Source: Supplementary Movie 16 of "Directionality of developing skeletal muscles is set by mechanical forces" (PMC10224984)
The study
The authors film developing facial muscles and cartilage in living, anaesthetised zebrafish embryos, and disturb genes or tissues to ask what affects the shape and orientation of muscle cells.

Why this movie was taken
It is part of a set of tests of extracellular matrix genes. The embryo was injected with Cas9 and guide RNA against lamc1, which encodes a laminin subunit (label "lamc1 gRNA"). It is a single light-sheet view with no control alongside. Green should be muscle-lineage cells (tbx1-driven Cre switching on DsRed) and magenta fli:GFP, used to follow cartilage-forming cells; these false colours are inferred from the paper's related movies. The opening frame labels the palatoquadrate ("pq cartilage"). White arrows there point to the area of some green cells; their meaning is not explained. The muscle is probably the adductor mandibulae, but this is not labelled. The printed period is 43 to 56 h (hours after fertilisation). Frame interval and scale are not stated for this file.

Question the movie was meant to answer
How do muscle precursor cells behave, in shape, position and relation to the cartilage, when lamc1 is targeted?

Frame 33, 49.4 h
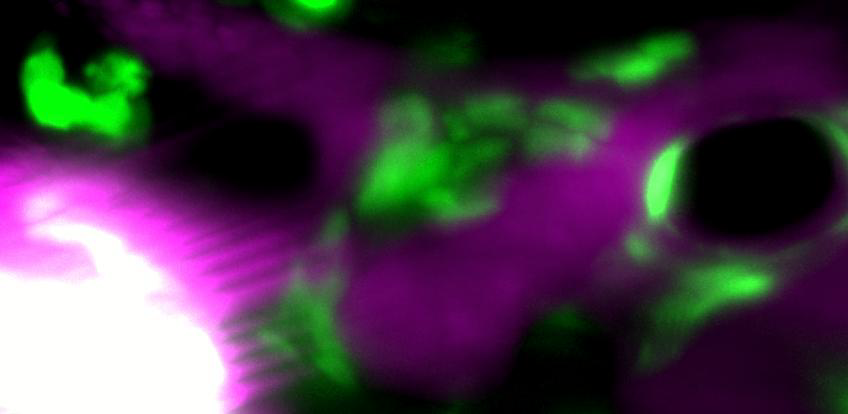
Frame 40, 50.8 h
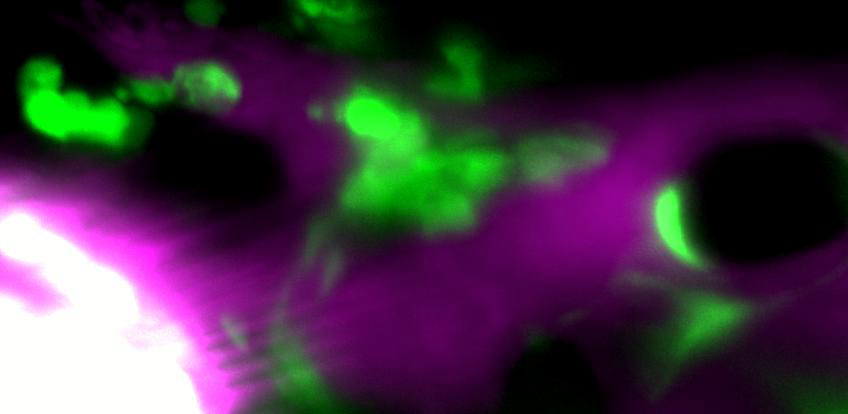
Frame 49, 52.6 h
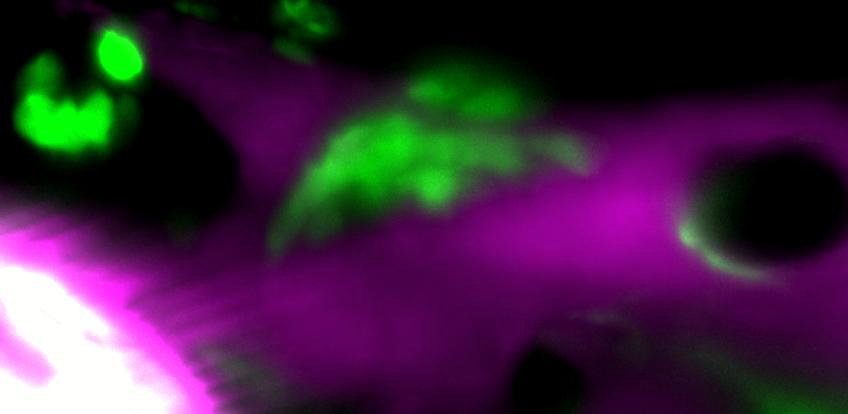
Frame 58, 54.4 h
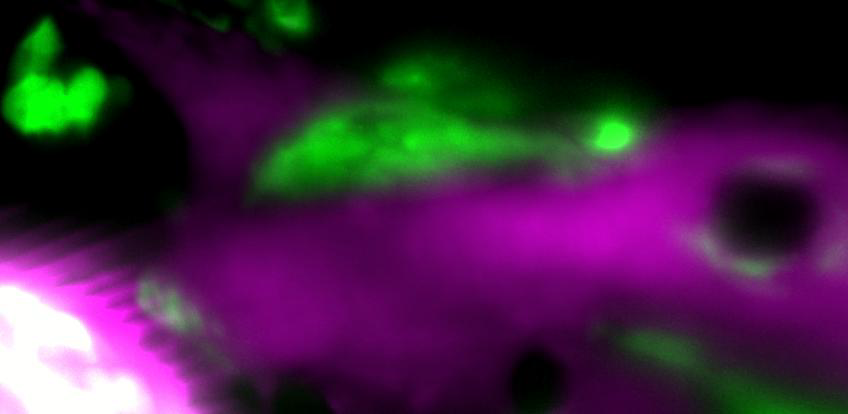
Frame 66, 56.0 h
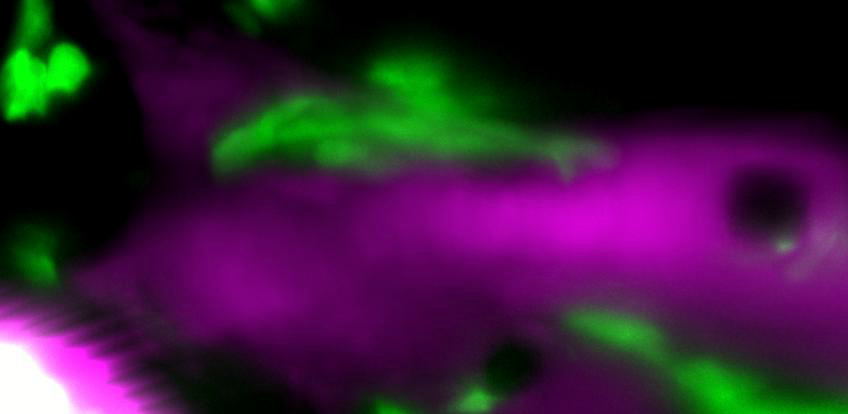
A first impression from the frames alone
The crescent lining cell appears to travel around the closing space against the rotation of the surrounding tissue. Seen: the bright crescent holds the cartilage-facing side of the rim until about 50.0 h. It then slides along the lower rim (50.8-52.2 h), thins and grows a fine tail hugging the rim (51.4-53.4 h), and lies at the bottom by about 54.0 h. By 55.2-56.0 h the remaining signal is thin concentric arcs on the far lower side. Over the same period the palatoquadrate and muscle turn in the opposite sense, so passive rotation in the image plane does not explain the movement. The space shrinks to roughly half its earlier width from about 52 h. Inference: a lining cell may be migrating or spreading around a narrowing lumen (pharyngeal pouch or cavity, or vessel). Alternatively, successive lining cells may enter focus as the section through a tilted tube changes. The notes describe the cell and the shrinkage but not this counter-movement.

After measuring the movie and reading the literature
Shifting green rim around a narrowing hole
The green crescent that seems to travel round a closing hole beside the jaw cartilage is more likely several lining cells of a narrowing blood vessel seen in turn through hand-picked slices than one migrating cell, but the movie cannot settle it.

The test that would settle this, following labelled cells through the full 3D stacks with a vessel marker, cannot be run on the exported slices. Two tests I could run came out against parts of my reading. The crescent is not brighter in the fli:GFP channel than its surroundings (0 of 22 frames), so its pale colour is no evidence that it is endothelial. And no whole-slice jump was found where the crescent suddenly fades, between frames 47 and 48.

Beside the narrow end of the palatoquadrate, the cartilage rudiment of the upper jaw, lies a dark round hole with a green crescent on its rim. In this one hole, in one lamc1-targeted embryo, the shift that the first reader saw is real. The brightest rim signal moves anticlockwise from about 180 degrees (left) to 235-245 and then about 290 (below), while the cartilage axis turns clockwise from 39 to 1 degrees. The hole shrinks from about 162 to 68 pixels in equivalent diameter. Times need correcting: 14 held frames, then 15 minutes per frame.

Whether one cell travels is another matter. The crescent leans smoothly over frames 38-47, but large changes in slice content fall in that same stretch, the greatest at 44 to 45. It dims in one step at 47-48. Two separate rim peaks are resolved at once in 2 of 31 frames, 49 and 60, which looks like a handover between cells. Yet a single peak drifts without a gap over frames 50-59, so movement or change of shape of one cell stays open. The legend says that slices were selected by hand at every time point, which can by itself bring successive cells into view.

In the one control embryo that shows the site (Movie 8), a wide ringed tube bends into a round mouth there, with several curved green cells along it. It also narrows later, and its bright side stays on top. With the paper's statement that tbx1:Cre traces blood vessels, I read the hole as a vessel, probably a first-arch artery (about 80%), and the moving signal as several wall cells seen in turn (about 65%). An epithelial cavity is the main alternative identity.

Narrowing of an embryonic zebrafish artery at overlapping ages is known for the dorsal aorta (PMC11392406). Nothing here points to laminin loss. The source paper does not discuss the structure; its figure from this movie crops almost all of it out.

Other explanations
A. One lining cell migrates, spreads or changes shape round the wall (about 18%). For: smooth lean in frames 38-47, gap-free drift in 50-59, no slice jump at 47-48. Against: two coexisting peaks in frames 49 and 60, sharp dimming at 47-48, hand-picked slices with large changes during the lean. 
B. Pharyngeal pouch, mouth corner or other epithelial cavity with flat lining cells (about 14%). For: large, unlabelled, sharply bounded; reporter co-expression not shown. Against: in Movie 8 a ringed tube runs into the hole. 
C. Passive in-plane rotation with the cartilage (about 1%). Against: opposite sign. 
D. A specific effect of laminin loss (about 2%). One lamc1 embryo; a narrowing ring is also in the control.

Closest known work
Nearest opened: PMC11392406: the dorsal aorta narrows between 48 and 72 hours as endothelial cells elongate along flow. Same: narrowing of an embryonic zebrafish vessel at overlapping ages. Differs: another vessel, averaged over ages, no travel round the rim. What would be left as new is only circumferential movement of a wall cell, and that is not shown here. 
PMC9239679 (opened): kdrl:mCherry shows a branch of the first aortic arch at the pseudobranch, at 4-6 days; supports first-arch vessels in the area, not this event. 
PMC10224984 (source; opened): same movie; tbx1 lineage includes vessels; hole not discussed. 
PMC4401640 (abstract only): endothelial migration in vessel regression, a possible mechanism for rival A. 
PMC7847271, PMC5338034 (abstracts only): pharyngeal arch artery precursors in zebrafish.

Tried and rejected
Co-expression of fli:GFP by the crescent, first inferred from its pale colour, was tested against flanking tissue and dropped as evidence (0 of 22 frames brighter). A slice jump as the cause of the 47-48 fading was tested and not found. Muscle PCA as a rotation measure: noisy (-18 to 37 deg), replaced by the cartilage mask. Whole-image phase correlation was dominated by static bright areas and not used. Radial fit of the Movie 8 ring missed the rim at frame 28 and was scattered at 32 and later; only the broad trend is used. Movie 8 also opens with a held frame, so plotted hours there may be about 1 h late. Movies 2, 9, 12, 17 were opened for repeats without a usable view.

